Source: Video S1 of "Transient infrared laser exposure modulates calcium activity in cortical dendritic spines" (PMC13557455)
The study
The authues expose primary cortical neurons (E18 tissue, 14 to 21 days in vitro; species not stated) to brief infrared laser heating and use confocal imaging to study calcium in dendritic spines, the small protrusions on dendrites, and in the soma.

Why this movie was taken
It is a representative example of the single-exposure pulse-train protocol (1875 nm, 250 µs pulses at 200 Hz for 500 ms, dish near 30°C). The supplement says the laser is applied 1 min into the video. Neurons are sparsely transfected with GCaMP8f-syn1 (shown yellow, brighter when calcium rises); only spontaneously active neurons were used. Top: the neuron with coloured region outlines. Bottom: mean intensity over time for the soma, one dendrite and its spines. By position and shape, red appears to be the soma, green the dendrite, other colours the spines. Heating can briefly defocus the image, an optical artefact. The printed clock runs 0 to 119.97 s, about 0.67 s per frame. Scale bar 10 µm.

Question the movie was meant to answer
Does calcium in the soma, dendrite and individual spines differ before and after the laser exposure, and if so where and when?

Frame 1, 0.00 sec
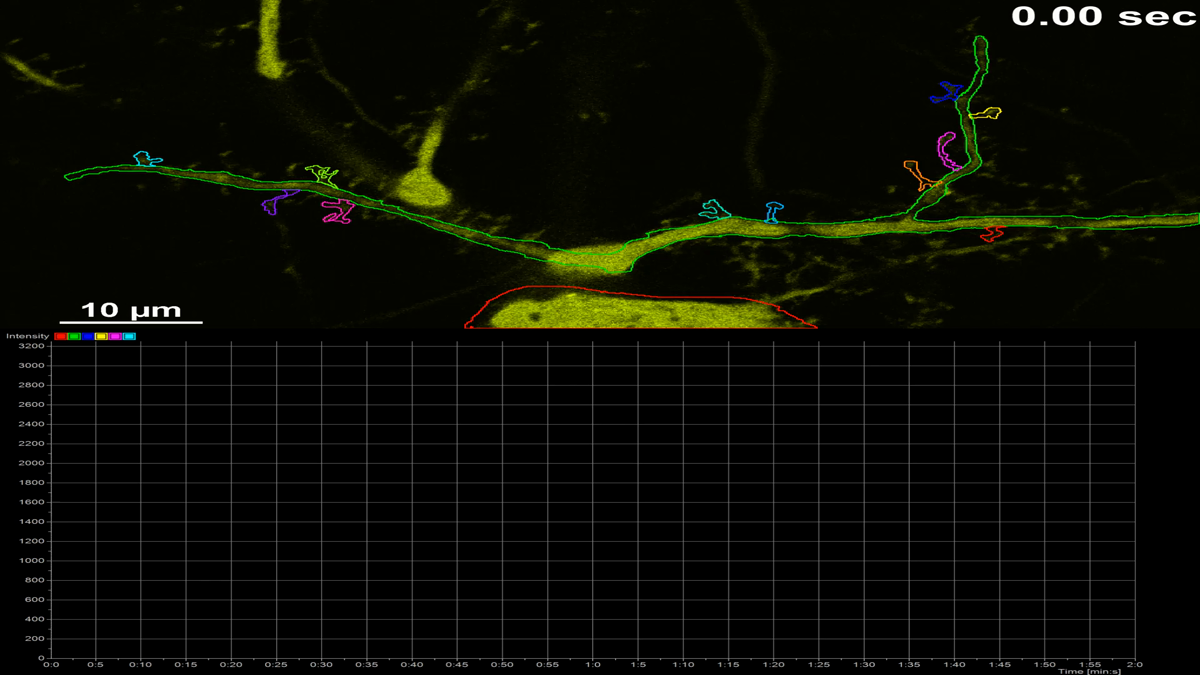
This neuron collects input on its dendritic spines and integrates it in the dendrites and soma, and GCaMP8f reports the calcium in each compartment. In cortical neurons generally, glutamate opens NMDA receptors and calcium channels in a spine, and its narrow neck helps keep that calcium local. When the cell fires, by contrast, voltage-gated channels admit calcium into the soma, dendrites and many spines almost together. Pumps, exchangers and buffers then bring it back down. The experiment asks whether half a second of pulsed infrared heating, due at about 1 min, alters these signals, and whether spines, dendrite and soma respond alike. Heat could act on membrane currents, channels, calcium stores or synaptic release.

The cell is probably near rest: the soma and thick dendrite base carry most of the signal, while thin branches and spines are faint. Much of that gradient may simply reflect how much indicator-filled cytoplasm lies in the confocal section, so it does not show that the soma holds more calcium. The dendrite thickens beside the soma and probably joins it outside this plane. Its branches look smooth and continuous, without the beading typical of injured dendrites. The traces are still empty, so neither spontaneous activity nor a stable baseline is established yet.

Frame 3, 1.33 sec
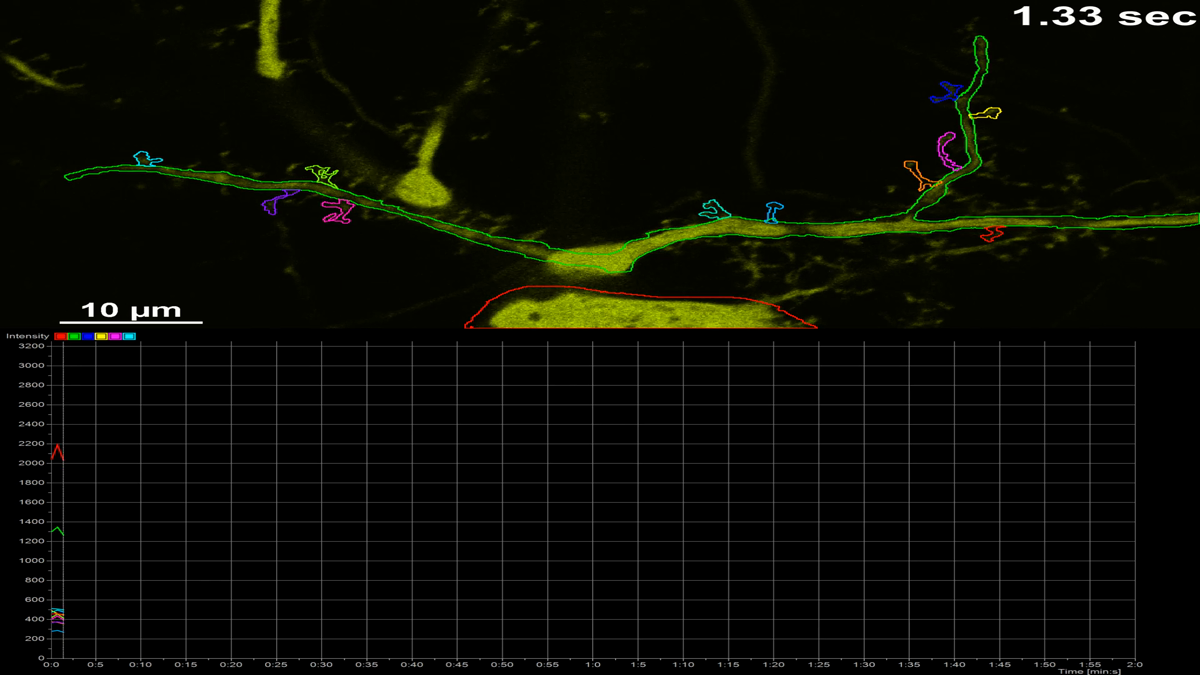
The neuron probably starts the recording with a small cell-wide calcium event: soma and dendrite rise together for one sample and then fall back. The first trace points put the soma near 2,050-2,200, the dendrite near 1,300 and the spines between about 280 and 500. The gain over the first sample is only about 6% in the soma and 3% in the dendrite, but the thick dendrite base, its thin distal stretch and thick processes nearby all step up at once. One or a few spikes admitting calcium through voltage-gated channels would do this. A slight focus shift cannot be excluded from one sample, and only a few spines rise above their noise.

Sampling matters here: GCaMP8f signals from single spikes are known to decay within a few hundred milliseconds, so at one frame per 0.67 s a brief spike or synaptic input could rise and fade unseen. Bursts, which load more calcium, should be easier to catch. These levels are only a provisional baseline, best compared within each compartment, since the averages also depend on cytoplasmic volume and how much dark background each outline encloses.

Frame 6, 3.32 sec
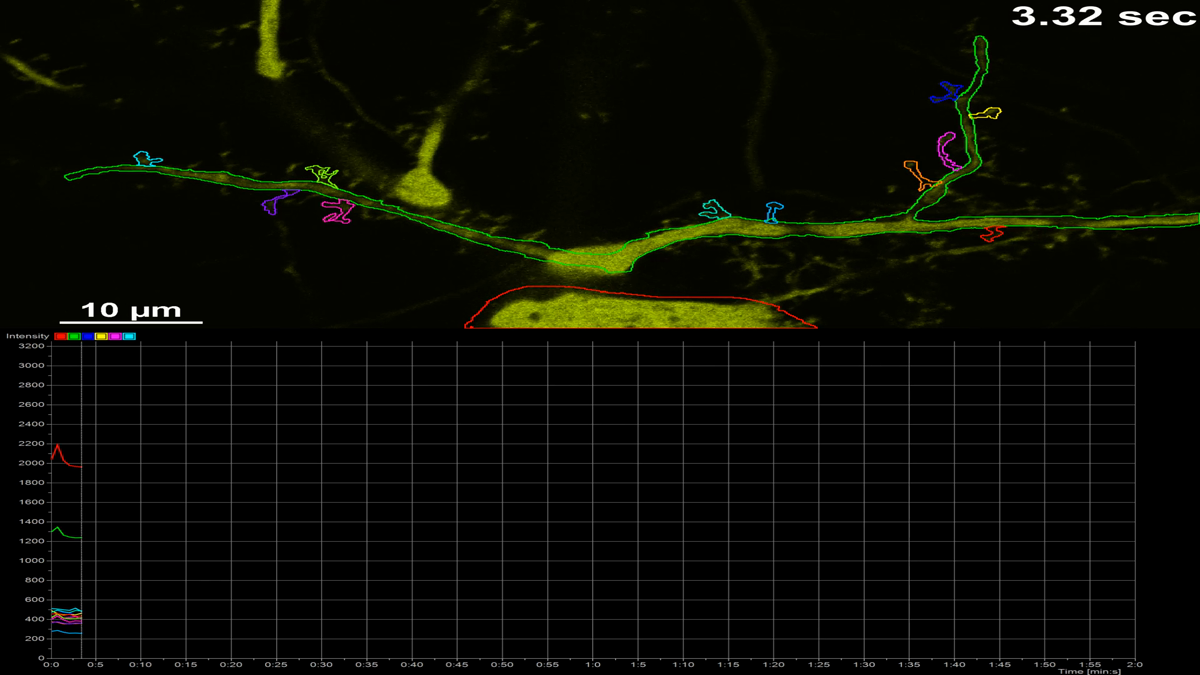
The neuron has settled into a quieter state: after the opening event, soma and dendrite fell steeply at first, then ever more gradually, and have been nearly flat since about 2.7 s, near 1,970 and 1,240. That smooth shared decay supports a small real calcium transient. Measured from these levels, the peak was roughly 10% in both compartments, and the starting values were probably not true rest. One or a few spikes could have let calcium into both, with pumps, exchangers and buffers then clearing it over about 1-2 s. A brief focus shift, or early bleaching adding to the decline, remains possible.

The lowest spine trace also eases down slightly, and the others mostly fluctuate within noise, so the frames do not show whether all spines shared the event. The flat segment is a better, though short, baseline for each compartment.

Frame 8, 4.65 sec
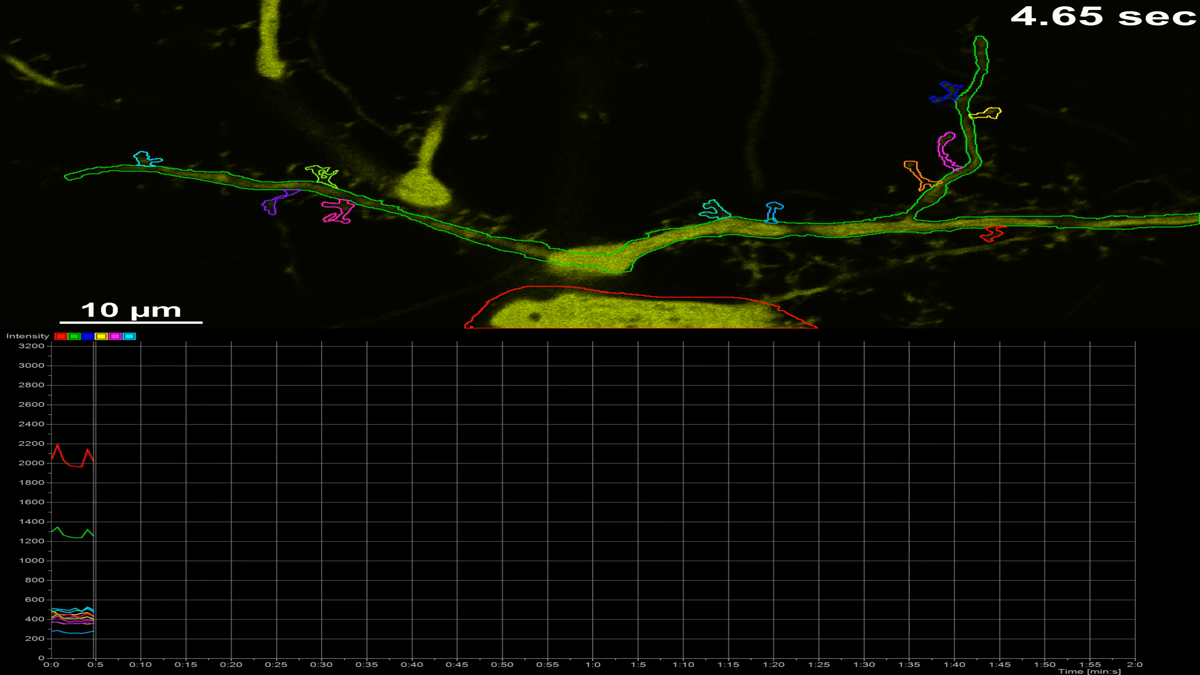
The neuron has probably fired again: soma and dendrite calcium jump together between 3.3 and 4.0 s, from about 1,970 to 2,130 and 1,240 to 1,320, then lose much of the gain by 4.65 s. This 6-8% rise repeats the first event about 3.3 s later, with a similarly fast onset and slower fall. That fits one or a few spontaneous spikes opening voltage-gated channels throughout the cell, with clearance then bringing calcium down. The sampling is too coarse to show whether soma or dendrite led.

Bleaching cannot produce a renewed rise, and the soma keeps its outline and dark, indicator-poor spots, which makes a focus shift less likely without excluding it.

Some spine traces, including the lowest, edge upward, but too little beyond noise to establish spike-driven calcium in individual spines. Two such events are too few to define a rhythm, but they show spontaneous activity against which the laser response must be judged.

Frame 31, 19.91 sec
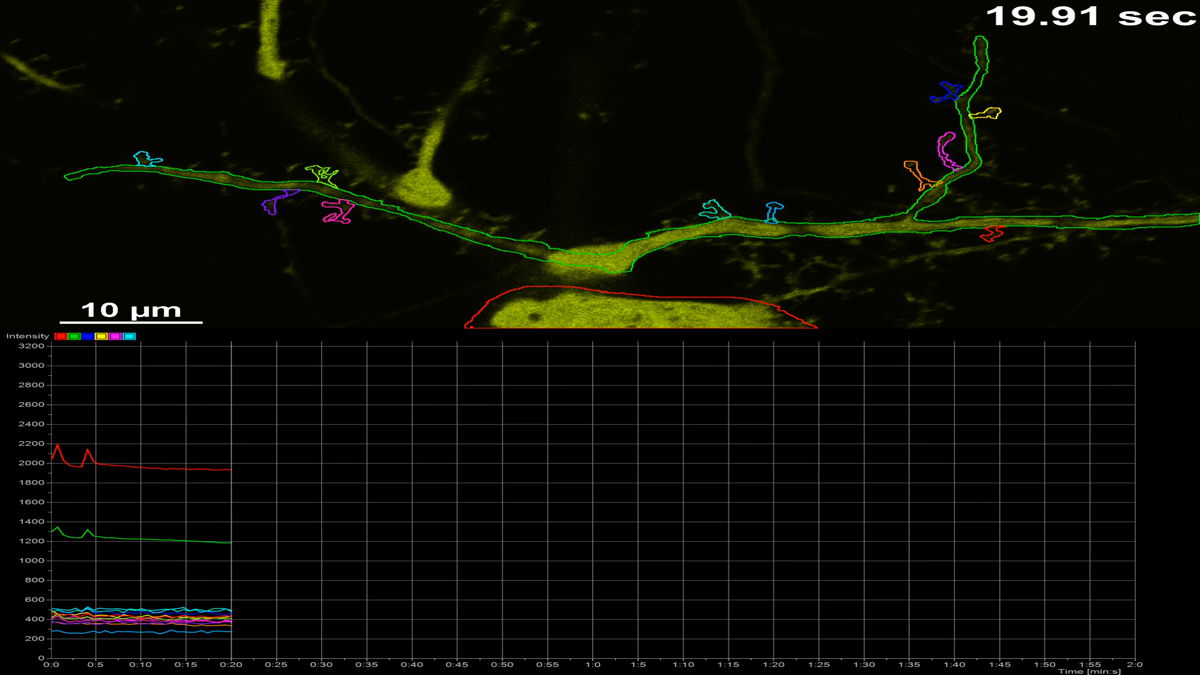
The neuron has fallen quiet: after the second event, neither soma nor dendrite shows another clear calcium rise for about 15 s. Two events 3.3 s apart followed by silence look like a short cluster. This cell probably fires irregularly, as cultured cortical neurons often do when network input is intermittent, though brief single spikes could still be missed.

After the fast recovery, soma signal creeps from about 2,000 to 1,930, nearly levelling after 14 s, while the dendrite keeps sliding from about 1,250 to 1,190. These losses of roughly 3-5% are far slower than GCaMP8f's own decay, so they probably reflect bleaching or slight focus drift, perhaps with slow clearance of residual calcium. The outlined spines show no distinct local transient, but a thin unoutlined process beside the distal dendrite brightens alone for one sample near 12.6 s, by more than half, while the dendrite next to it stays flat. Isolated local calcium signals can therefore occur in this field before any laser. The laser response must be judged against a gently falling baseline.

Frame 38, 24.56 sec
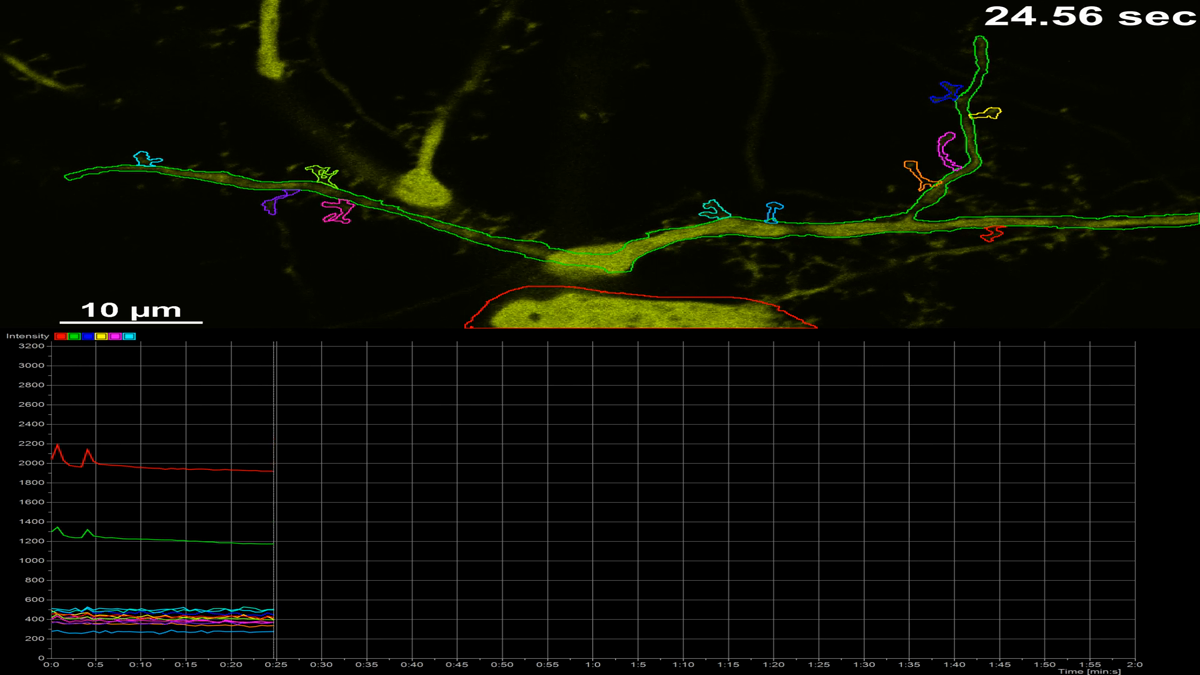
The neuron stays silent, with no shared calcium rise in soma and dendrite and no distinct local transient in any outlined spine. The lull now lasts about 20 s, and isolated brief spikes could still be missed at this sampling.

The soma slips from about 1,930 to 1,915 and the dendrite from about 1,190 to 1,170, while the spine traces only fluctuate. The soma's near-levelling was therefore not a true plateau. With the last visible event so far back, residual calcium clearance is a weaker explanation for this slide, and bleaching or slow focus drift a more likely one. The dendrite may fade proportionally faster because it is thin, whereas the soma extends beyond the scanned field and could be resupplied by diffusion of unbleached indicator, but that is a guess. The outlines and dendritic shape hold steady, so nothing suggests failing calcium control before the laser.

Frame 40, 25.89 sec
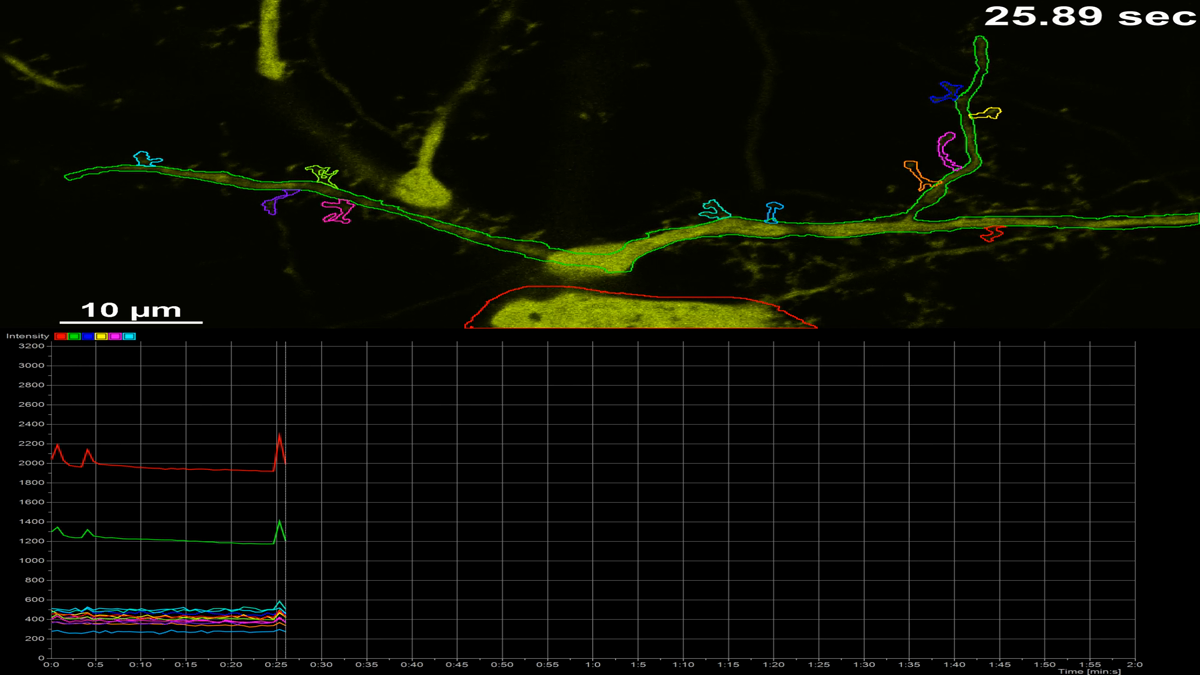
The neuron breaks its 20 s silence with its largest calcium event so far, and this time the spines appear to take part. Between 24.56 and 25.23 s the soma jumps from about 1,915 to 2,290 and the dendrite from about 1,170 to 1,410, roughly 20% in each. Several spine traces peak in the same sample, the highest going from about 500 to 580. A rise shared by spines on separate branches fits a spontaneous spike or short burst opening voltage-gated channels cell-wide better than input to one spine. Part of the spine signal could be spill-over from the adjacent dendrite.

By 25.89 s clearance has removed most of the rise, leaving the soma near 2,000 and the dendrite near 1,200. The dendrite seems to recover more completely, perhaps because its higher surface-to-volume ratio favours extrusion, but one sample cannot establish that. The unchanged cell outlines argue against a focus shift. This is well before the laser, so later shared transients of this size need not be heat-evoked.

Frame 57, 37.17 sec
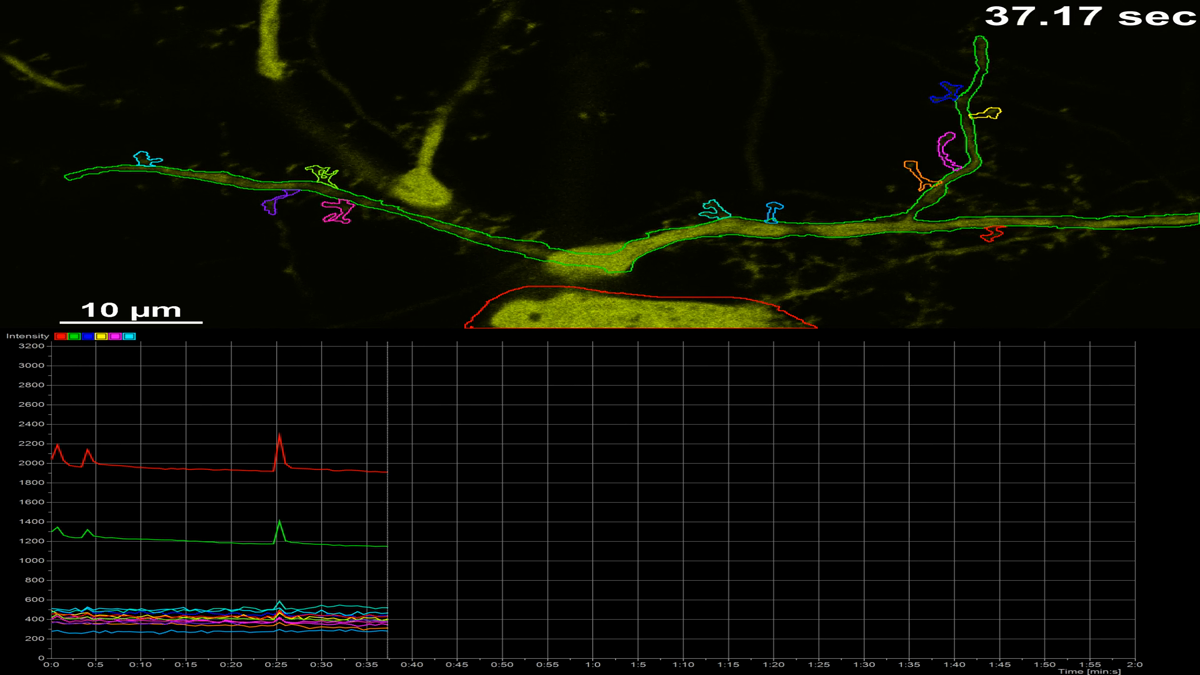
The neuron clears the calcium from its large event and falls silent again, with no further shared soma-dendrite transient by 37.17 s. Most of the remaining excess is gone by about 26.5 s. The soma then creeps from about 1,950 to 1,910, and the dendrite from about 1,190 to 1,150. This fast-then-slow course fits pumps, exchangers and buffers removing spike-driven calcium, followed by the same gradual fading as before. Both now sit at or below their pre-event levels, so the event left no lasting calcium elevation. The dendrite's apparently fuller recovery is hard to separate from its steeper baseline fade.

The spine traces begin to diverge: after the event the highest climbs slowly from about 490 to 520-530 and stays there, while another sinks toward 300. Spine motility or slight focus drift probably moves indicator into or out of these small outlines; sustained local calcium is possible but unproven. Individual spines therefore need their own pre-laser baselines.

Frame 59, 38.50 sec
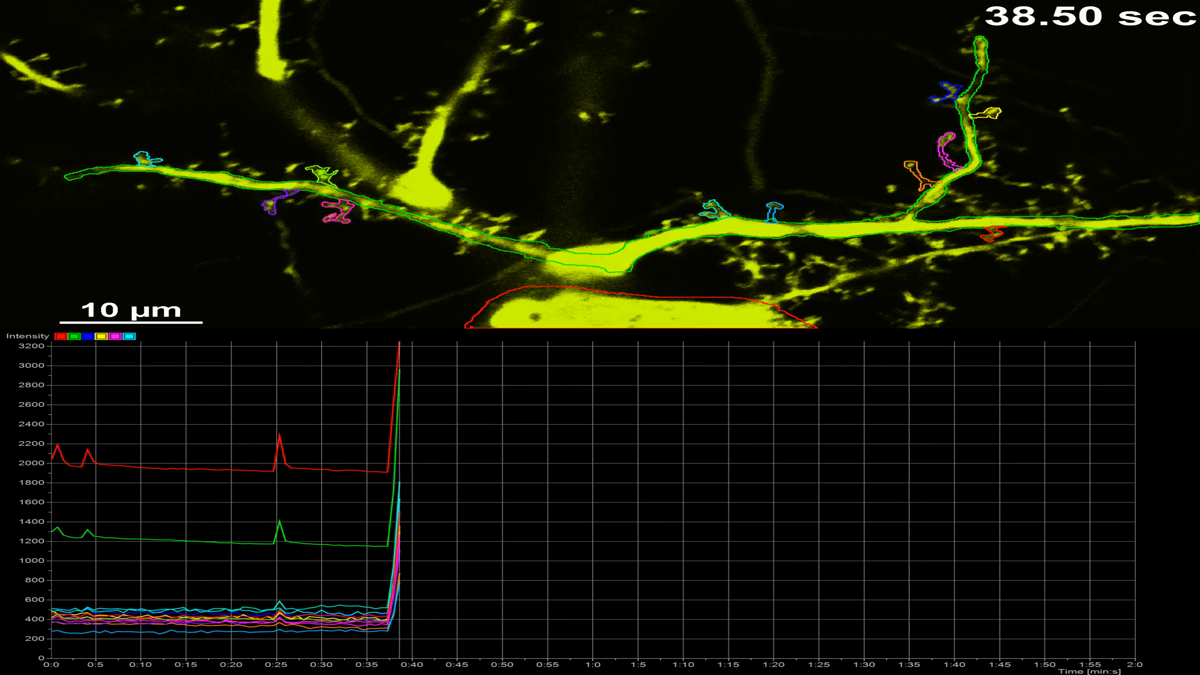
The neuron launches by far its strongest calcium event, probably a spontaneous burst, because the laser is not due for another 20 s. Calcium rises in soma, dendrite and all outlined spines within the same sample, then climbs further over the next: the dendrite goes from about 1,150 to 1,730 to 2,970, and the soma reaches about 3,250, at the top of the axis. Earlier events peaked within one sample, so sustained firing that admits calcium faster than clearance removes it fits better than a lone spike.

The spines roughly triple, the highest from about 520 to 1,800, and many unoutlined spines emerge along the branches. This makes genuine spine calcium entry much more convincing, though dendritic spill-over may still contribute. Back-propagating spikes and synaptic NMDA receptor currents could both supply it. The thick processes nearby brighten too. They also rose with the soma in each of the small earlier events, and labelling is sparse, so they are probably this neuron's own branches seen in cross-section; their brightening does not by itself show a culture-wide burst. The structures stay sharp and in place, so defocus is unlikely.

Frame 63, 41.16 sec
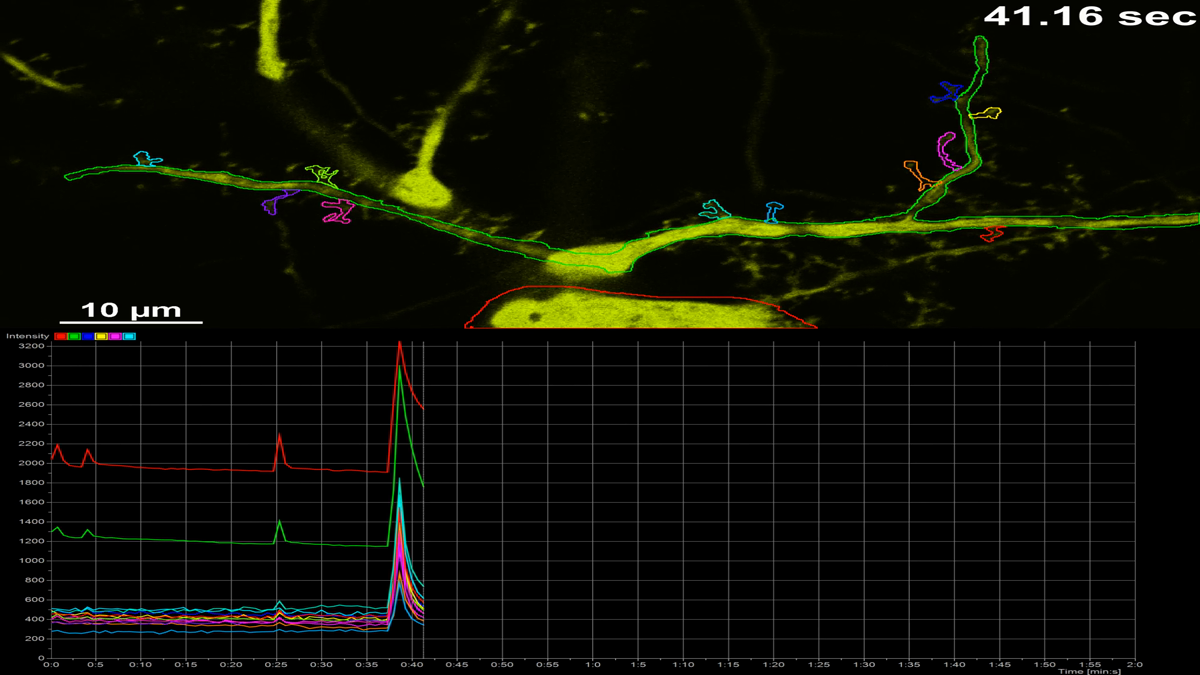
The neuron's burst has ended or greatly weakened, and clearance now dominates in every compartment without any visible second rise. Spines recover fastest: by 41.16 s the highest trace has fallen from about 1,830 to 740, leaving roughly a sixth of its rise. The dendrite, down from 2,970 to 1,760, keeps about a third, and the soma, near 2,550, about half. This order fits surface-to-volume ratio: extrusion pumps act on little cytoplasm in a spine but on much more in the soma, and spine calcium can also drain into the dendrite. In other neocortical neurons spine transients decay about twice as fast as dendritic ones, through higher surface-to-volume ratio and weaker buffering [PMC2034355].

Recovery is slower than after the smaller events, probably because a heavier load strains buffers and pumps, though weak continued firing could add to it. The thick processes nearby dim in parallel, as branches of the same cell would. This slow, compartment-dependent decay is the cell's own, before any laser.

